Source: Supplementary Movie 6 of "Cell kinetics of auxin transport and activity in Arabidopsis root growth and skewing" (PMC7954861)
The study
The authors switch on synthesis of the hormone auxin in chosen root cell types of living Arabidopsis seedlings with estradiol, and follow single nuclei in 3D over time to measure how root cells move.

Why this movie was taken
It shows single-nucleus tracking routes in two root regions. Left panel, MZ: meristem zone; right panel, EZ: elongation zone. Nuclei carry 35S:H2B-RFP and were tracked in Imaris from confocal stacks (30 slices, 1.40 µm apart) taken every 8.75 min for about 6 h. Lines are computed tracks, not fluorescence; their colour is time (rainbow bar, blue early to red late). The red dots are not explained. The line is pWOX5:XVE:YUC1-TAA1; DR5:VENUS. The caption mentions mock (no estradiol) and estradiol; the frames seen carry no treatment label, so mock is likely but unsure. Time zero is 20 min after treatment. Each panel has its own clock, and the two can disagree. Scale bar 50 µm.

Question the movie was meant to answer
What paths do nuclei take in each of the two zones, and how do paths within a zone compare with one another?

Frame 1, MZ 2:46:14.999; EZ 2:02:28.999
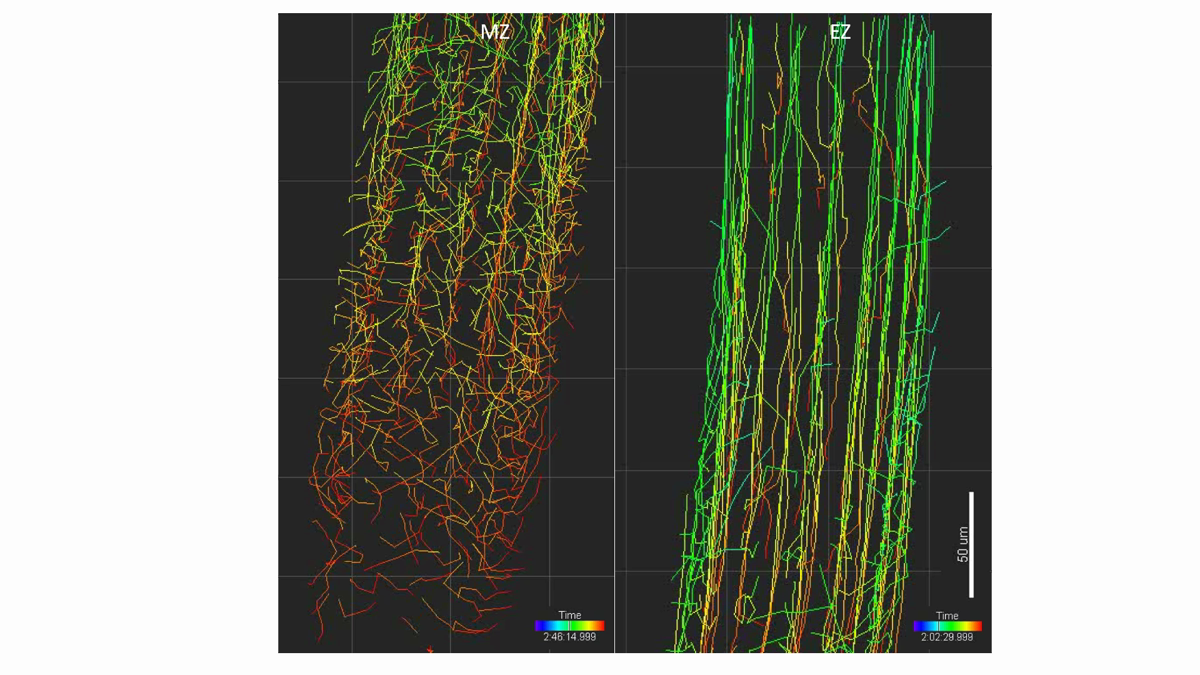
An Arabidopsis root grows by making cells in the meristem and then stretching them in the elongation zone, where turgor drives expansion along the root axis. Walls cement neighbouring cells together, so they cannot migrate: a nucleus is mainly carried by growth, plus small shifts inside its cell and separation at division. Auxin tunes this expansion. In this line, estradiol would induce YUC1 and TAA1 in the quiescent centre, making auxin at the tip; the treatment here is unlabelled, probably mock. The tracked H2B-RFP nuclei report movement, not auxin level.

The elongation-zone nuclei follow long, nearly parallel paths along the cell files, with later times generally tipward. This fits whole files being pushed forward together as cells shootward of them lengthen. The meristem nuclei give shorter, jagged paths, and the tip end holds almost only late segments, as expected if the apex advanced into that region. Sideways steps across files are unlikely to be true cell movement; with small, crowded nuclei sampled every 8.75 min, linking errors probably contribute, so jaggedness alone does not show random motion. Late-coded segments are already drawn at these mid-run clock times, so the display probably summarises accumulated routes rather than one instant.

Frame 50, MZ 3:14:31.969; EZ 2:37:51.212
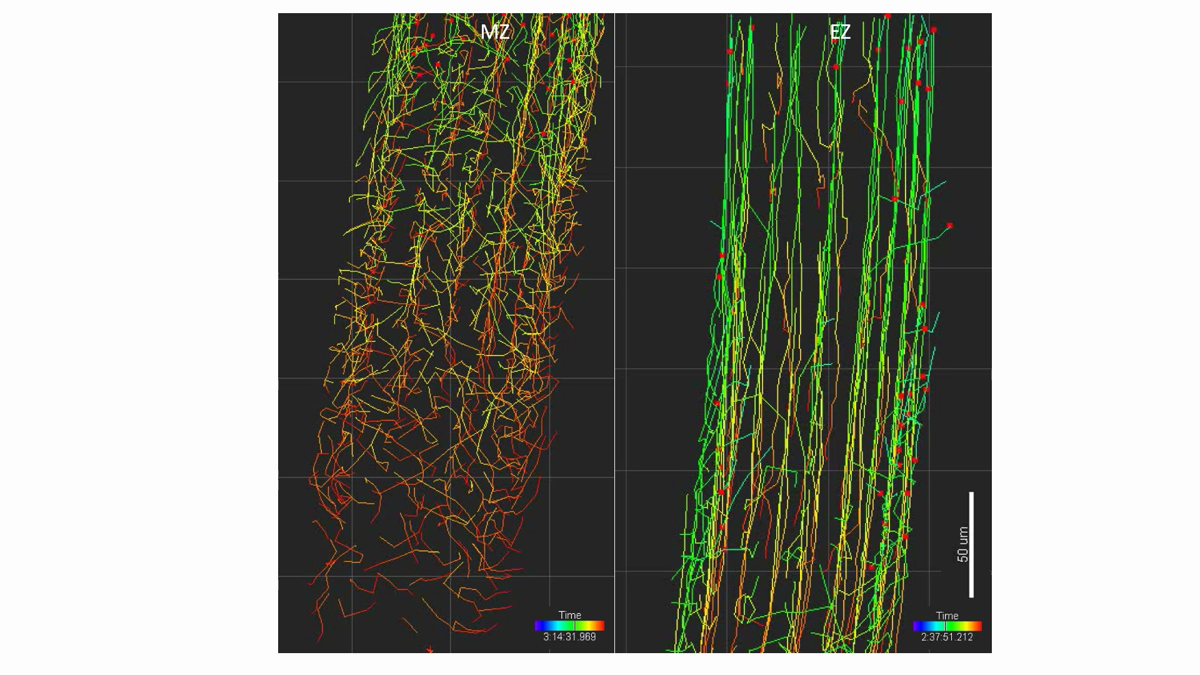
The tracked nuclei now seem to be seen at their current positions: red dots appear on the routes, mostly on early-coded stretches that suit the running clocks. This refines the earlier note, since the unchanged lines would be whole-run routes laid out in advance.

On that reading, the meristem nuclei occupy only the shootward part of the field by about 3:14, and the tipward paths remain empty. That supports an apex carried into this region by expansion of cells behind it. In the elongation zone, marked nuclei appear by 2:13 and concentrate along both flanks, probably in outer files; few mark the centre, perhaps because deeper nuclei are detected less reliably.

Some nuclei start outside the flank, at the ends of short sideways segments, where a mislinked spot is likelier than a cell leaving its file. Individual dots cannot be matched securely enough here to give speeds.

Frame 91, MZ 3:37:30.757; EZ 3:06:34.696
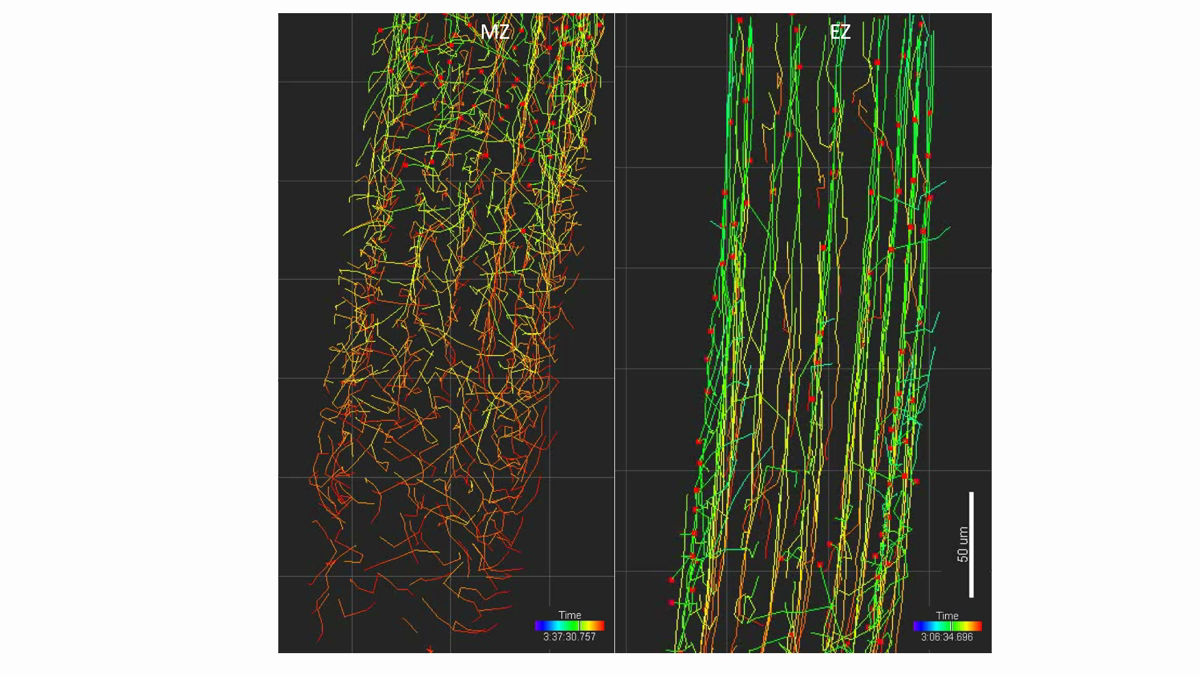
Growth carries the meristem nuclei further tipward. They enter from the shootward edge, and their leading ones reach roughly 45 µm beyond the earlier front (if the scale bar applies to both panels), while the late-coded routes ahead stay empty. Positions update once per 8.75-min stack and this span holds two updates, so the pace is about 2.5 µm/min. Since the nuclei arrive as a broad group across many files, this is probably whole-tissue displacement: cells elongating behind push the meristem forward.

The cells in the elongation-zone field are, for now, also carried as a block rather than stretched. Nuclei that can be paired, on both flanks and from the shootward part almost to the tipward end, all advance about 22 µm in the latest stack. The expansion driving them must therefore lie farther shootward, and these cells have probably not begun rapid elongation.

Nuclei occupy most of one flank in a spaced row and now also mark central files, so the near-empty centre I noted earlier was at least partly temporary. The outlying nucleus beyond the other flank vanished from there, and its route joins the files by a long sideways step. Walled cells cannot cross files that fast, which strengthens the mislinking explanation.

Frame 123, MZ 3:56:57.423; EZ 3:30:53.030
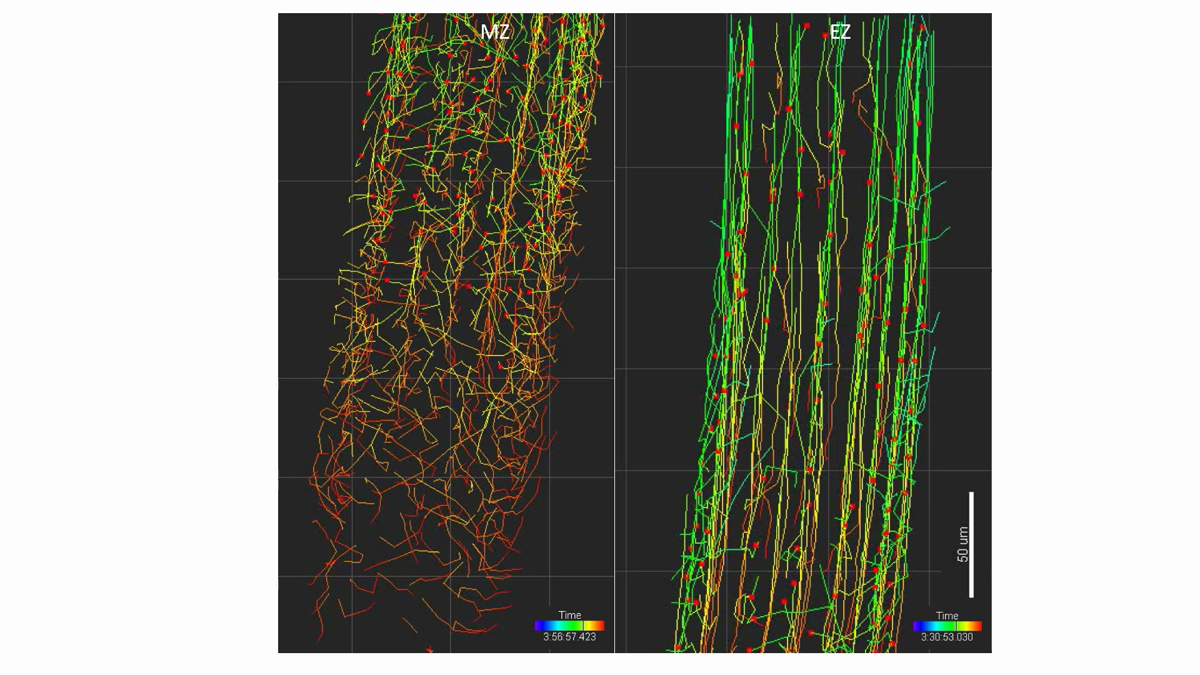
Elongation shootward of the meristem keeps pushing it tipward. The tracked nuclei shift together by about 20 µm in each of three successive stacks, some 60 µm in 26 minutes across many files, while the late-coded routes nearest the tip are still unoccupied. That is about 2.3 µm/min, somewhat faster than the 0.1 mm/h average reported for wild-type roots in another study [PMC10671601]. It matches the untreated root in this study's own growth movie, about 2.5 µm/min at this age, and not its estradiol-treated WOX5 root, which by then advances only about 0.2–0.4 µm/min. This root is therefore very probably the mock one, although each comparison rests on a single root.

In the elongation-zone field, the block-like advance begins to break up. Nuclei at all levels still moved about 22 µm per stack at first, but in the latest stack those toward the shootward end move about 18–19 µm and those farther tipward about 21 µm. Cells at the shootward end are probably starting to stretch. Nuclei now mark several inner files along much of their length, and the row on one outer flank thins and lies slightly inward. Cells are not changing files; more likely the root tilts or shifts in depth, so different files become trackable.

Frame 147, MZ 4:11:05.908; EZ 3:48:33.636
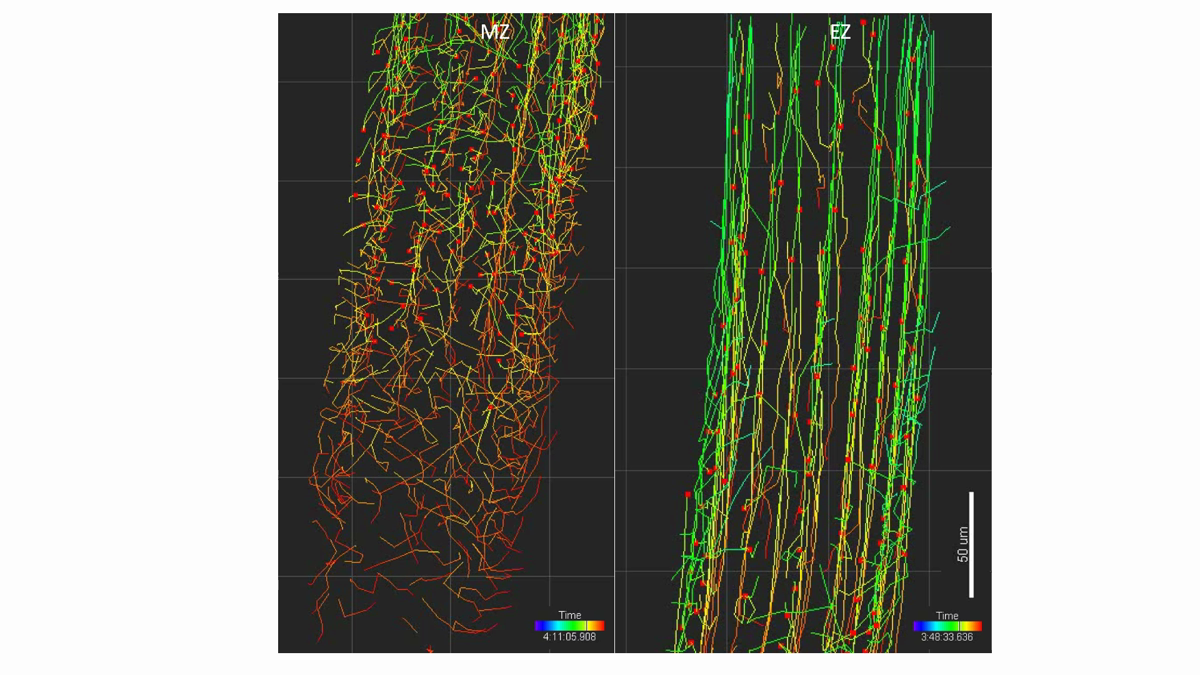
The meristem is still being carried tipward by cells expanding behind it. Its nuclei shift together by about 19 µm, all in a single stack update, so the pace is about 2.2 µm/min, slightly below the 20 µm per stack before. The late-coded routes nearest the tip stay empty. Because displacement adds up along a growing axis, meristem nuclei should inherit nearly all the expansion shootward of them, even if they grow little themselves. Their travel therefore does not measure meristem growth.

The elongation-zone field is now stretching, mainly from its shootward end. Over two stacks, nuclei there slow from about 16 to 12–13 µm per stack, while those at the tipward end still move 18–20 µm. Each nucleus is carried by the expansion behind it, so this growing difference means that cells between them are lengthening, as expected when the elongation zone comes to occupy this part of the root.

One nucleus appears on an outer flank exactly where a mid-run route begins. Nothing there shows a division, so this is probably a newly detected nucleus rather than a new cell. Outer cells are still being picked up, so trackability varies locally.

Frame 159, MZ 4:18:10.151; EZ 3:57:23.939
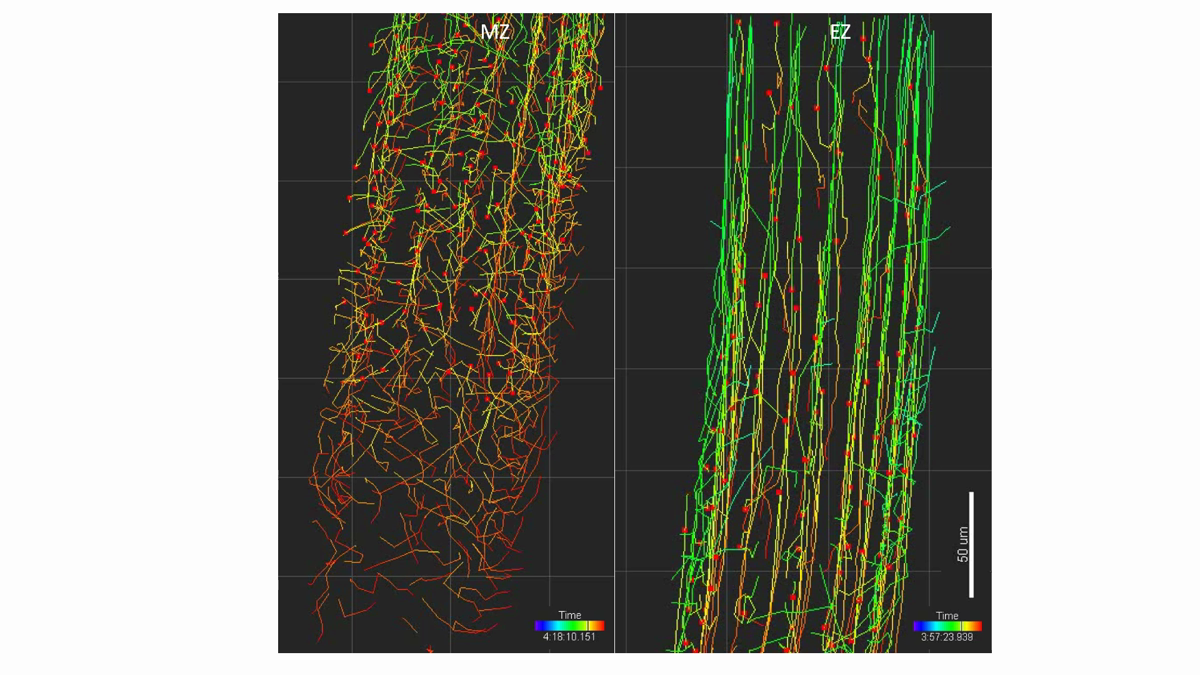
Cells in the elongation zone stretch as they push the root forward. Nuclei paired along their files move about 12 µm tipward in one stack near the shootward end, 15–16 µm midway and 17–19 µm near the tipward end. Displacement growing toward the tip is what lengthening cells should produce, since each nucleus adds the expansion behind it; rigid sliding would move all equally, as it did before this gradient appeared. The nucleus newly picked up on the outer flank follows its file tipward, so it behaves like a real nucleus in a file.

The meristem nuclei shift together by about 18 µm in their own stack, close to 2 µm/min. That is a little less than the 20 and 19 µm of the preceding stacks, so a mild slowing may have begun. The meristem's single far leader is no longer seen ahead of the group, and no nucleus sits one step beyond its last place, so it was probably lost from detection.

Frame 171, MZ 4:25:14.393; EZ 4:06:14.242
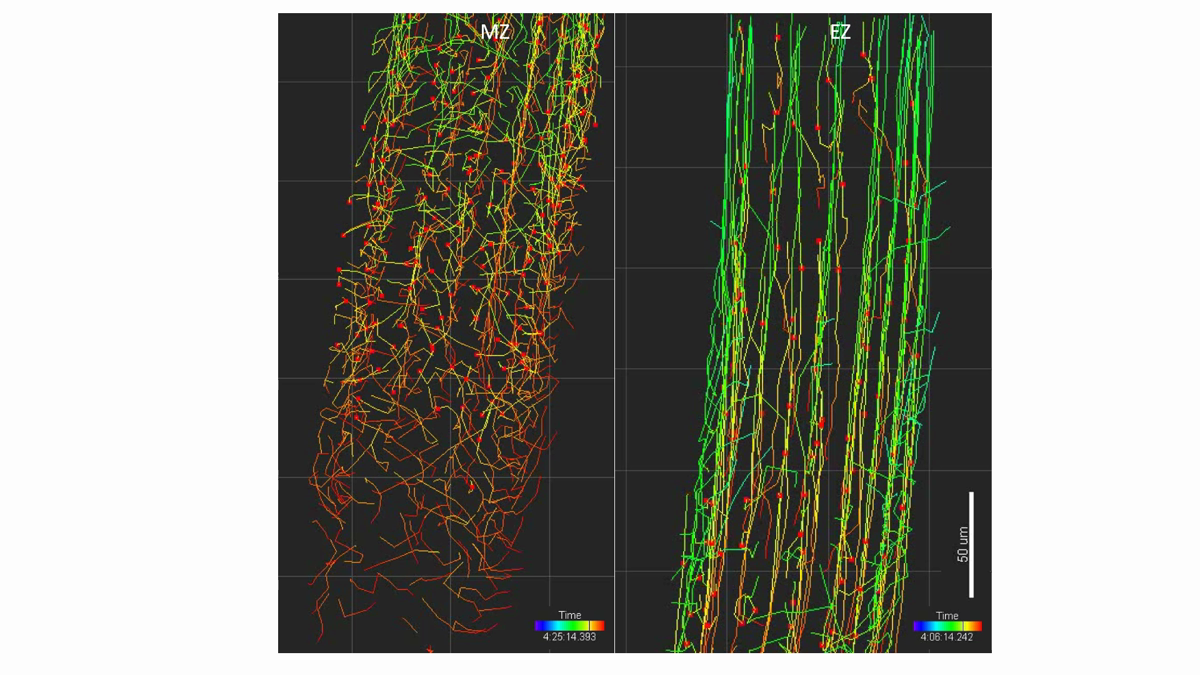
Cells toward the shootward end of the elongation zone appear to stretch fastest and push everything ahead of them tipward. Over one stack, the best-isolated nuclei, again tentatively paired along files, move about 7–9 µm near that end, 14 µm midway and 16–17 µm farther tipward. This repeats the previous gradient, and most of the gain comes in the shootward half. Expansion per unit length therefore seems weaker toward the meristem, as expected where cells are only starting to elongate.

The meristem mostly rides along: well-separated flank nuclei and several at the front all advance roughly 16–19 µm in one step, about 2 µm/min. That near-uniform displacement contrasts with the elongation-zone gradient and supports whole-tissue transport with little local stretching. The similar tipward elongation-zone step fits too, if the panels are comparable and share the scale.

An inner-file elongation-zone nucleus appears at the start of a route, probably newly detected; no division is evident.

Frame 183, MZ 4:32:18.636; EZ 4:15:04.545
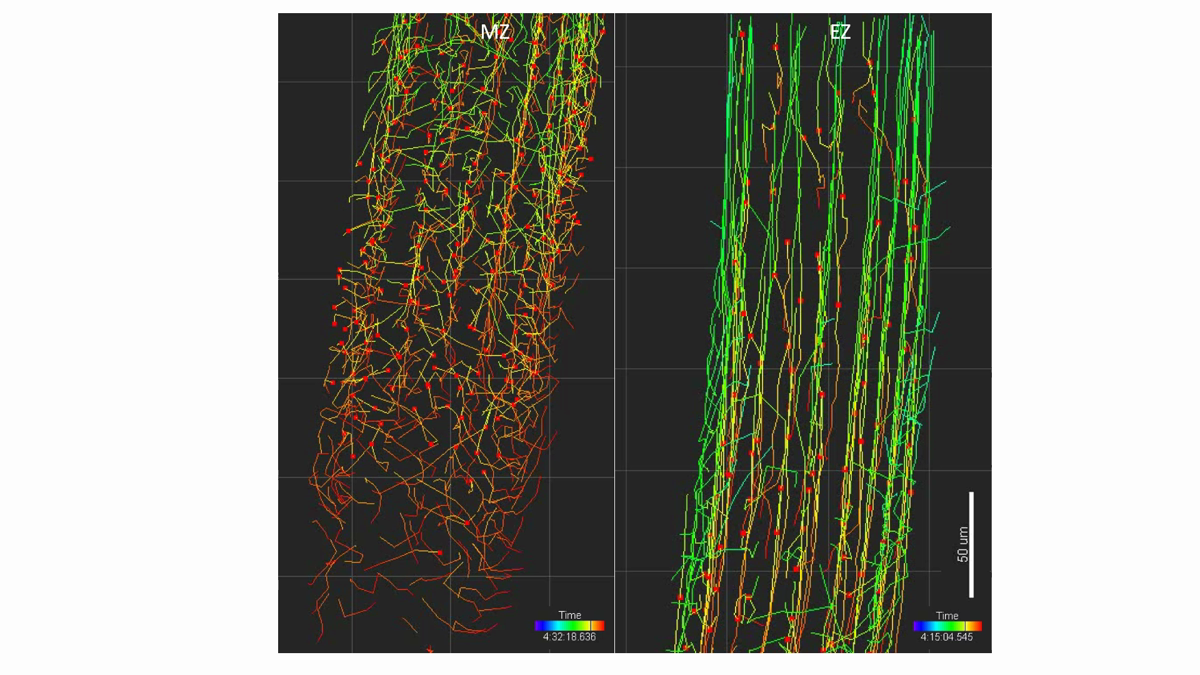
Both flanks of the meristem are pushed tipward together, which argues against appreciable bending over this one-stack step. A well-isolated nucleus on each flank, at nearly the same level, advances about 17 µm, and others along one flank cover roughly 16–19 µm. Nuclei on both flanks shift slightly to the same side, following the root's tilt, so the tissue translates along its axis rather than widening. Any slight gain toward the tip is too close to measurement error to reveal the meristem's own slow growth.

In the elongation zone, tentative pairings again give smaller steps near the shootward end, about 5–9 µm, and about 16–17 µm from midway onward, placing most visible stretching shootward. However, the sharpest rise between neighbouring inner nuclei is too steep for expansion alone, and walled files cannot slip past one another. Mispairing, or nuclei shifting within their long cells, probably contributes. My earlier local gradients therefore support the direction of stretching better than its exact profile.

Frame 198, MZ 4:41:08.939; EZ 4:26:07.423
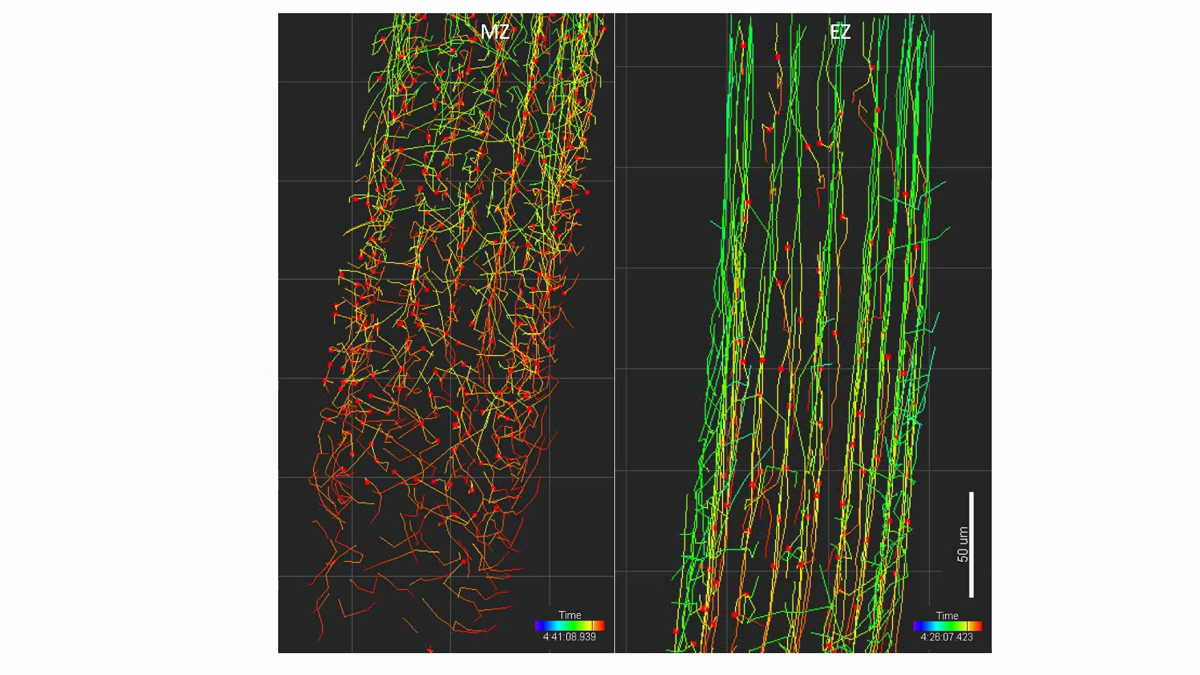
The elongation zone keeps lengthening, and its files seem to do so in step. Over one stack, paired nuclei move tipward about 4–6 µm near the shootward end, 10 µm a little farther along, 13–15 µm midway and 15–16 µm beyond. At the 10 µm level, nuclei near both flanks and in an inner file advance almost equally, as wall-bonded neighbours must. Over the shootward 170 µm or so, this gradient amounts to lengthening of roughly 40–45% per hour, close to the peak of about 40% per hour reported for Arabidopsis roots [PMC11085590]; beyond it the steps level off. The small shootward steps suggest that much of the expansion driving the tip lies within this field.

The meristem is carried about 17 µm in its own stack step, nearly uniformly along the axis. It also shifts about 2 µm toward one side, by the same amount in its leading and its shootward nuclei. It is therefore moving along its slightly tilted axis rather than turning.

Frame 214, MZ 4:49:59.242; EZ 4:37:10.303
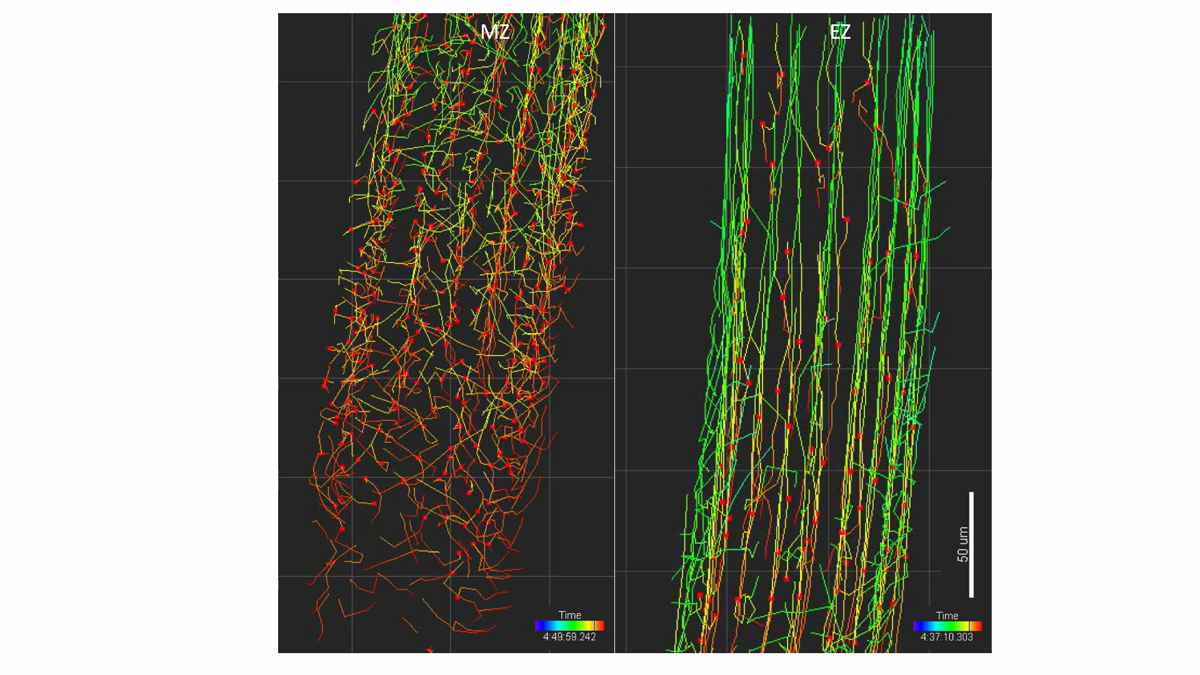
The meristem keeps riding tipward, but more slowly than before. Its nuclei shift together by about 16 µm in one stack, near 1.85 µm/min, after 20 µm per stack an hour earlier and a gradual fall since. Expansion behind it is therefore probably declining. One nucleus sits ahead of the group, and it lies one normal step (about 17 µm) beyond the previous leader, so it is probably the same nucleus. No drawn route joins those two positions.

That mismatch is general here. Meristem nuclei lie only about 6–7 µm apart and are carried more than twice that far between stacks, while drawn links are mostly only 3–7 µm long and point shootward nearly as often as tipward. The tracking has probably joined each nucleus to its nearest neighbour rather than to itself, so the jagged routes do not show where these nuclei went.

Elongation-zone cells still stretch. Tentatively paired nuclei move about 7–8 µm near the shootward end, 10–11 µm around the middle and roughly 14–16 µm farther tipward. Some between the first two levels seem to move only 2–6 µm, which expansion alone would not produce; mispairing or nuclear shifts inside long cells could explain this.

